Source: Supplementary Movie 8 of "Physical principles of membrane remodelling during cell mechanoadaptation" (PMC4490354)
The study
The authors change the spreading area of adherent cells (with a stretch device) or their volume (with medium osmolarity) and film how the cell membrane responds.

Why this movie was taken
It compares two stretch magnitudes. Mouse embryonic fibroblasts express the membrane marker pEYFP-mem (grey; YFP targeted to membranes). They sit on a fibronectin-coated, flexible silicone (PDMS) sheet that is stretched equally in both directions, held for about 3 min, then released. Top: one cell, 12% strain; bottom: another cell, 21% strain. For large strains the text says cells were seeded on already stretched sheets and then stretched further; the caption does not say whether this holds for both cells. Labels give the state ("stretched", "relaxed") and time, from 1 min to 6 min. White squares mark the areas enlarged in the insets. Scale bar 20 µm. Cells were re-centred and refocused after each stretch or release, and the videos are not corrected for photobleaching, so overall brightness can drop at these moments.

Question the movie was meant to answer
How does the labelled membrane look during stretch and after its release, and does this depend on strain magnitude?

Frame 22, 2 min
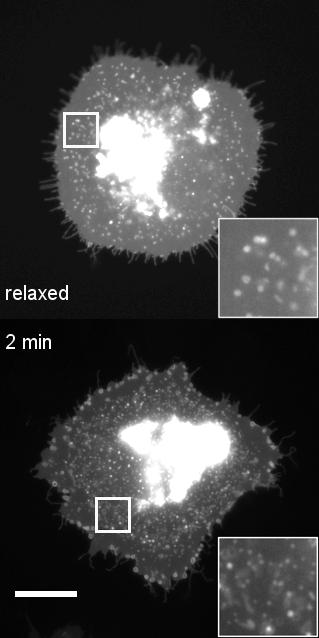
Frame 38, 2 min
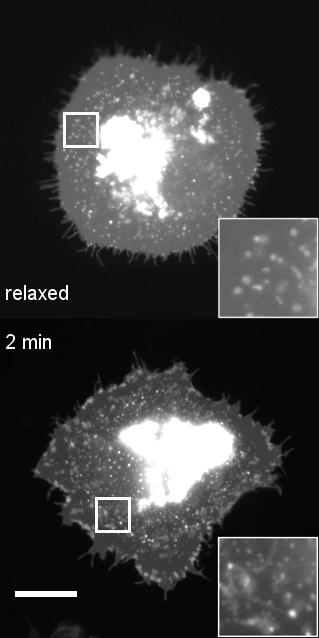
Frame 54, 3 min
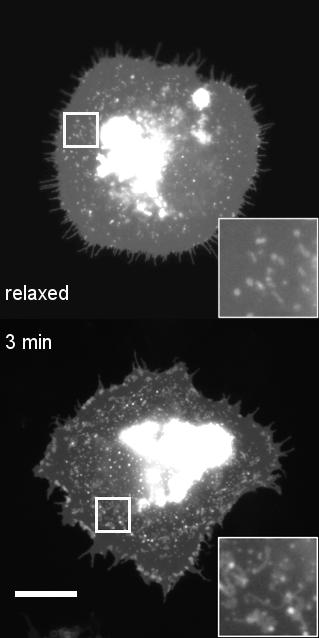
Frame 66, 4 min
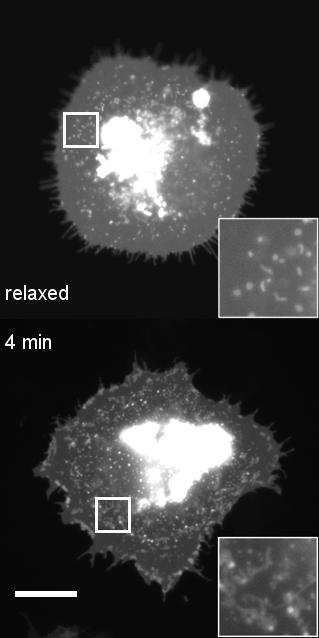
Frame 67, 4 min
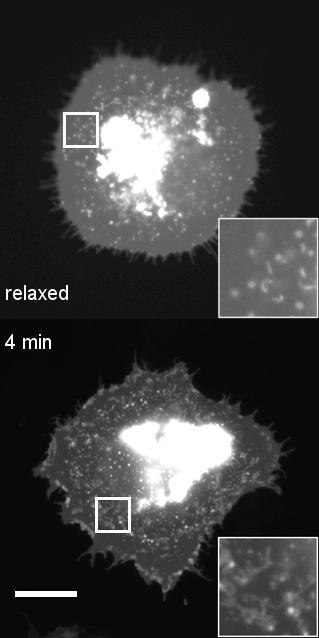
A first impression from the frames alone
One lobe of the 21% cell becomes smooth while other regions stay crowded with puncta. The close-ups show spots in this lobe in the first relaxed images. From about frames 26-43 much of its interior looks even and nearly free of spots, and it stays so to the end, while the regions above and below the nucleus keep dense puncta in the same focus. Clearance may therefore be set locally, for example by actin, lamella thickness, adhesion density or nearby edge re-extension, rather than by strain alone. Such variation within one cell weakens any comparison based on whole-cell spot density.

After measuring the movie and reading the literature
One patch starts sparse, then briefly clears more
After release of a strong stretch, one small patch beside the nucleus of one cell has fewer membrane buds than its surroundings from the start and loses some of these few during the first minute or so while the rest of the cell keeps its buds; whether it is more than the most extreme of many patches cannot be told from one cell.

The tests this claim most needs, an actin or adhesion channel and more cells at 21% strain, cannot be run: one cell is filmed, with one marker. The tests that could be run cut the finding down.

When a stretched fibroblast is released, surplus plasma membrane is parked in small buds and tubules that the cell later removes. The first reader saw one lobe of the 21% cell become smooth while other regions stayed spotted, and suggested that removal is set locally.

What is seen: only the upper inner part of that lobe is smooth. It was already sparse when the relaxed cell first came into focus, 6.7 spots per 100 um2 against 11.1 in matched regions. Between frames 9 and 25, in one focus block, it fell to 3.8 while matched regions stayed at 11.2. With the cell cut blindly into 18 lobe-sized tiles, the lobe tile ranked first or second for loss in 4 of 4 tilings, but this is five to eight spots becoming three to five. Later the advantage is not stable: ranks 3, 14, 1 and 13 at frames 38-48. Raw intensity variation in the lobe barely changes over the early block. The look of sudden smoothness near frame 26 is helped by a refocus and probable time gap.

Lower compression and early edge re-extension do not explain the patch. Large edge blobs beside it recall the paper's slow-release result, in which excess membrane collects at the edge (Fig 4a), but the edge there is no brighter than elsewhere. Picking the most extreme of 18 tiles by eye remains a serious rival.

Other films show that clearance can be uneven. In the S6 pair, retention varied widely in the control cell and little in the ATP-depleted one (CV 0.42 and 0.08). Faster loss near the edge held under all 9 settings in 1 of 5 energised cells, in 5 of 9 in two more, in 1 of 9 in another, and in none in the 21% cell itself. It is therefore neither general nor an explanation of the lobe.

The paper states that buds form between actin fibres and adhesions and are actively resorbed (Fig 2d). Cytochalasin D slows this (Supp Fig 7) and integrin blocking lowers density (Supp Fig 9). Later work places Arp2/3 actin at each bud (PMC10569792). Local differences are expected from this.

Verdict: partly confirmed. A sparse start is seen; modest early extra clearance is seen once; its cause cannot be told.

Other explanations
1. Sampling: the most extreme of 18 tiles picked by eye. For: rank 1-2 of 18 is what such a choice would give; unstable later ranks. Against: neighbouring discs fall together in frames 9-25. About 25%. 2. Focus, refocus or nuclear glare. For: jump at frame 26, saturated nucleus next to the lobe. Against: the fade precedes the jump, in one focus block. About 10%. 3. Excess membrane stored at the edge instead of in buds, as the paper shows for slow release (Fig 4a: edge blobs, smooth interior). For: big edge blobs border the lobe from frame 9. Against: edge-band brightness there is 1.24 of membrane level, within the 1.09-1.29 of other sectors. This could explain the sparse start, not the fade. About 10%. 4. Edge re-extension: edge moves 1.5 px or less there by frame 24; unlikely. 5. Lower strain: contradicted.

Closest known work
PMC4490354 (source, opened): same assay; uneven seeding and ATP/actin-dependent resorption stated; nothing found on regional rates. PMC10569792 (eLife 2023; opened, keyword passages only): nearest later result; after stretch release, actin is recruited to each bud through IRSp53-Rac1-Arp2/3 and flattens it; a local mechanism, no regional map in the passages read. PMC6181995 (opened, keyword passages): CLIC/GEEC endocytosis rises for under 90 s after release and needs vinculin. Left as new: only a measurement that bud retention differs between regions of one cell, with an edge trend in some cells. Six searches showed no paper on this, judged from titles and openings.

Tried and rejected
Sector counts were too coarse. The first lobe trace rose at frame 26 because edge blobs entered the mask. Raw variation (CV) inside a lobe rectangle did not fall over frames 9-25 (0.163 to 0.157) and rose at 26 (0.196), so this cruder measure does not show the clearing. Lobe disc retention at frames 100-126 spans 0.44-1.69. An earlier edge analysis gave about -0.1 in S3 and S5 soft and positive values under other rules, with overlapping patches whose p values were too small; replaced by a check. Total area from a check was corrupted by the inset and not used. Cannot be run here: repeat lobes at 21% (one cell filmed), LifeAct or paxillin with time, any blinded choice of region.

